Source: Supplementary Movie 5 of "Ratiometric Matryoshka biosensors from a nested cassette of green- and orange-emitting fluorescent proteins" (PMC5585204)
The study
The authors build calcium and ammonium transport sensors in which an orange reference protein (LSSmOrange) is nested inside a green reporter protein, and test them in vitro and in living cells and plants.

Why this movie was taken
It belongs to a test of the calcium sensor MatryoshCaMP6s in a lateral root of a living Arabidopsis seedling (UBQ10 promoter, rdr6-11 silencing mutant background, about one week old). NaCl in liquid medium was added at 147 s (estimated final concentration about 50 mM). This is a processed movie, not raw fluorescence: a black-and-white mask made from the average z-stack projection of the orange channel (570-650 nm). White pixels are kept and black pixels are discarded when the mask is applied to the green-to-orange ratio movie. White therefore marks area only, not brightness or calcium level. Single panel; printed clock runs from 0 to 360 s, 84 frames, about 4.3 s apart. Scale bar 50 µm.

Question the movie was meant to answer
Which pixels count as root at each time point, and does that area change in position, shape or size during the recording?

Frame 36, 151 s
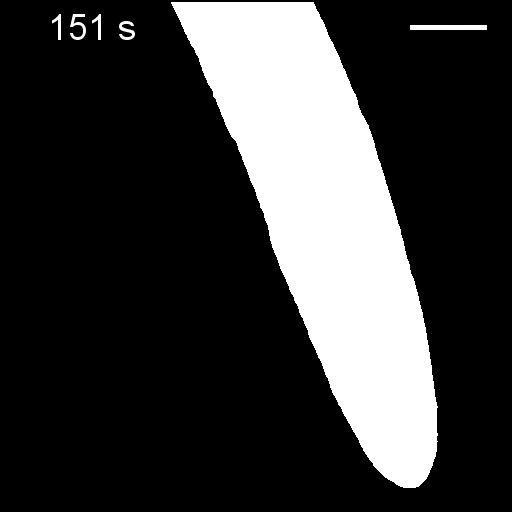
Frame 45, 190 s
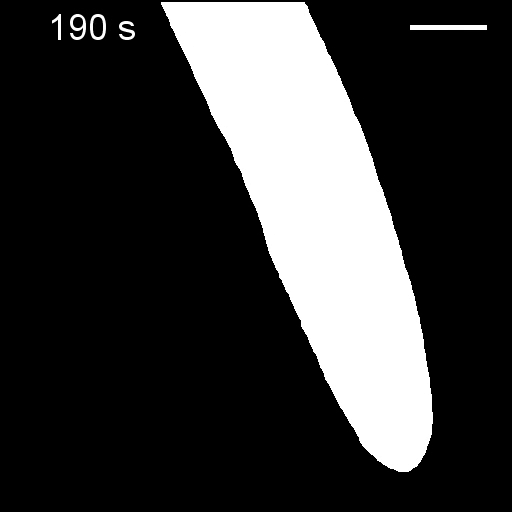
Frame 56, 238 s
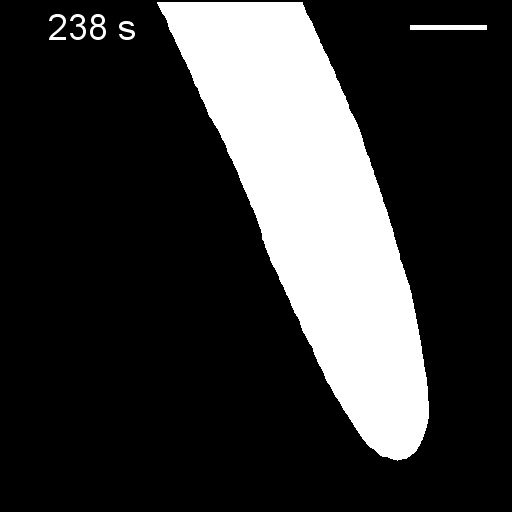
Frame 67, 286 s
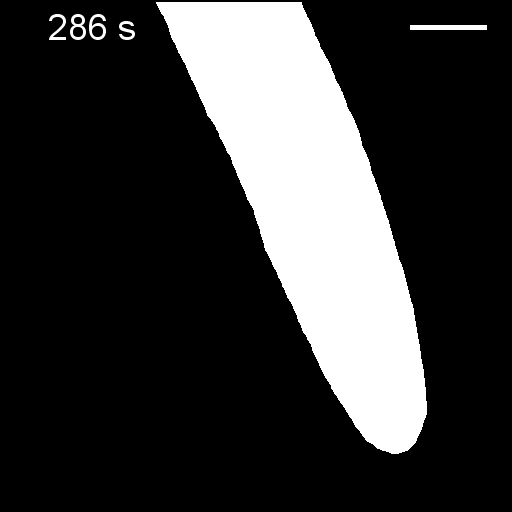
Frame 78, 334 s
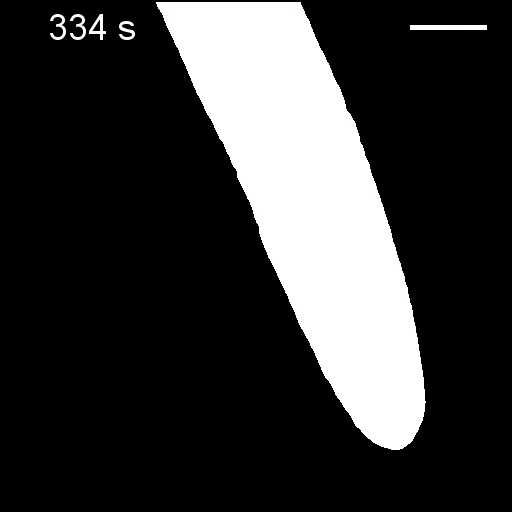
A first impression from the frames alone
A tip with no resolved growth shortens by about a tenth, suggesting very extensible walls along the axis. The mask carries its own landmark: a weak, persistent bend in the convex flank, roughly 240 µm behind the apex. By eye, this bend moves back along the axis by only a small part of the apex's roughly 35 µm retreat, so the landmark-to-apex distance falls by about 10%. This agrees with the cell tracking cited in the notes and does not depend on the view border. Evenly mixed 50 mM NaCl removes at most about 0.2 MPa of turgor (established estimate). A tenth of the length recovered elastically would therefore mean soft axial walls in cap and meristem. The alternative is that the local salt dose was high enough to abolish turgor, as the plasmolysed cells in the notes suggest. Either reading matters because the shortening occurs in tissue that showed no measurable growth beforehand, not obviously in a fast elongation zone.

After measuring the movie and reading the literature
Salt shortens a root tip by a tenth
In the one side-root filmed, the tip became about 9% shorter but only slightly thinner within about three and a half minutes of adding salt, while some surface cells shrank away from their walls, as expected when salt removes the water pressure that keeps a root stretched.

This is one root, filmed once (1 of 1). Salt dose at the tissue, turgor, washout and a salt-free addition were not measured or filmed, so the cause below is inferred.

The shortening itself is seen. The apex stays within a pixel or so for 33 frames, then retreats about 34 µm by 360 s. An outline cannot separate shortening from sliding, so I followed tissue in the brightfield movie. Tissue 240 µm behind the tip moved back 8 µm; tissue near the tip 28 µm. Axial strain from 20 to 260 µm was -8.9%, with every zone shortening: -13% near the tip and -7 to -9% behind it. Registration gave -9.4% (brightfield), -9.4% (orange) and -10.6% (green), and zero within about 0.1% before salt; rigid fits were worse. An imposed shortening was recovered. Tip tissue had moved just 0.4 µm in the 138 s before. The mask bend agrees, -10.6%, but is ill-defined before salt.

Some measurements are weaker or contrary. Transverse strain varies with method from +0.5% to -3.4%, so I say only that width changed much less than length. The basal zone had 1.5% pre-salt drift, two of three debris items did not serve as fixed marks, chained orange tracking failed, and green gains little over a rigid fit in the tip half. Depth was not measured, but tilt alone would need about 24°.

The reader's favoured meaning, very extensible axial walls, assumes a small turgor drop. Against that, about five protoplasts on the flanks behind the meristem show rounded ends and gaps at frame 56 in green, and at least two in brightfield by frames 67-84, judged by eye; none there at frame 33. Those cells have lost turgor. Since salt was added at the liquid/glass edge and its concentration only estimated, a strong local dose is likelier. The reader named this as the alternative. Plasmolysis is not resolved in meristem or cap, so soft walls there are not excluded.

The paper does not report or plot the shortening; Fig. 3 shows it unremarked, and Supplementary Fig. 7 has only pre-salt images of other roots. Volume loss on osmotic upshift, set by wall elasticity, is already reviewed (PMC10442022). What is left as new is a strain map of one root tip. It is chiefly a caution: this calcium recording comes from a shrinking root with plasmolysing cells.

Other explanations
1. Evenly mixed 50 mM salt with unusually extensible axial walls in cap and meristem (about 12%). For: meristem strain is real and there was no prior growth. Against: nearby plasmolysed cells indicate a far larger turgor drop, at least there. 
2. Tilt or curving in depth as the main cause (about 3%). For: 4° in-plane rotation and some change of focus. Against: 9% by tilt needs about 24°, roughly 95-100 µm of depth over 240 µm (geometry); z-projections agree with the single plane and every zone shortens. Depth was not measured, so a small share is possible. 
3. Drift or base pull (about 1% for the shortening). A uniform shift cannot give strain; rigid fits are worse in all 3 channels, though barely so in the green tip half. It does explain part of the swing at the border. 
4. Mask threshold change as fluorescence falls (about 1%). Brightfield does not depend on it. 
5. Active, calcium-linked contraction (about 2%). Timing overlaps and no test here separates it, but walled cells have no known machinery for it. 
6. Protoplast retraction read as wall shortening (a minor share, mostly at 220-310 µm; not separated by the tracker).

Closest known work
Nearest opened: PMC10442022 (passages), a review whose Fig. 1 describes turgor and volume falling with external osmolarity, first near-linearly while turgor lasts, depending on wall elasticity. Same principle. Left as new: only the zone-by-zone axial strain over minutes in one Arabidopsis lateral root tip. 
PMC7915054 (opened, passages): root growth drops immediately in hyperosmotic media from turgor loss; AFM of elongation-zone walls after days of osmotic stress. Differs in timescale; no rapid shortening in passages read. 
PMC12915607 (opened, passages): wall stiffness in the elongation zone changes after hours of sorbitol; cites an established osmotic-treatment method for wall elasticity in sepals. Differs in timescale or organ. 
PMC9871814 (opened, passages): root calcium under NaCl or PEG in a chip; no shrinkage in passages read. 
PMC4844282 (not opened; abstract): plasmolysis as the standard result of turgor loss. 
Not finding a direct match rests on 10 title/abstract searches and is weak evidence.

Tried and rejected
A whole-script run returned nothing, apparently over time, and was split. Chained orange tracking failed and was replaced by direct registration. Debris as fixed fiducials: only 1 of 3 stayed nearly still. The pre-salt mask bend is diffuse (sd 9 µm), so it is not the main measure. PMC7875531 (recalled lead) was not available and is not used. Apparent zone differences in onset (base and tip lead, mid-meristem lags) were not pursued: one root, unknown salt path. Plasmolysed cells were judged by eye, not segmented.

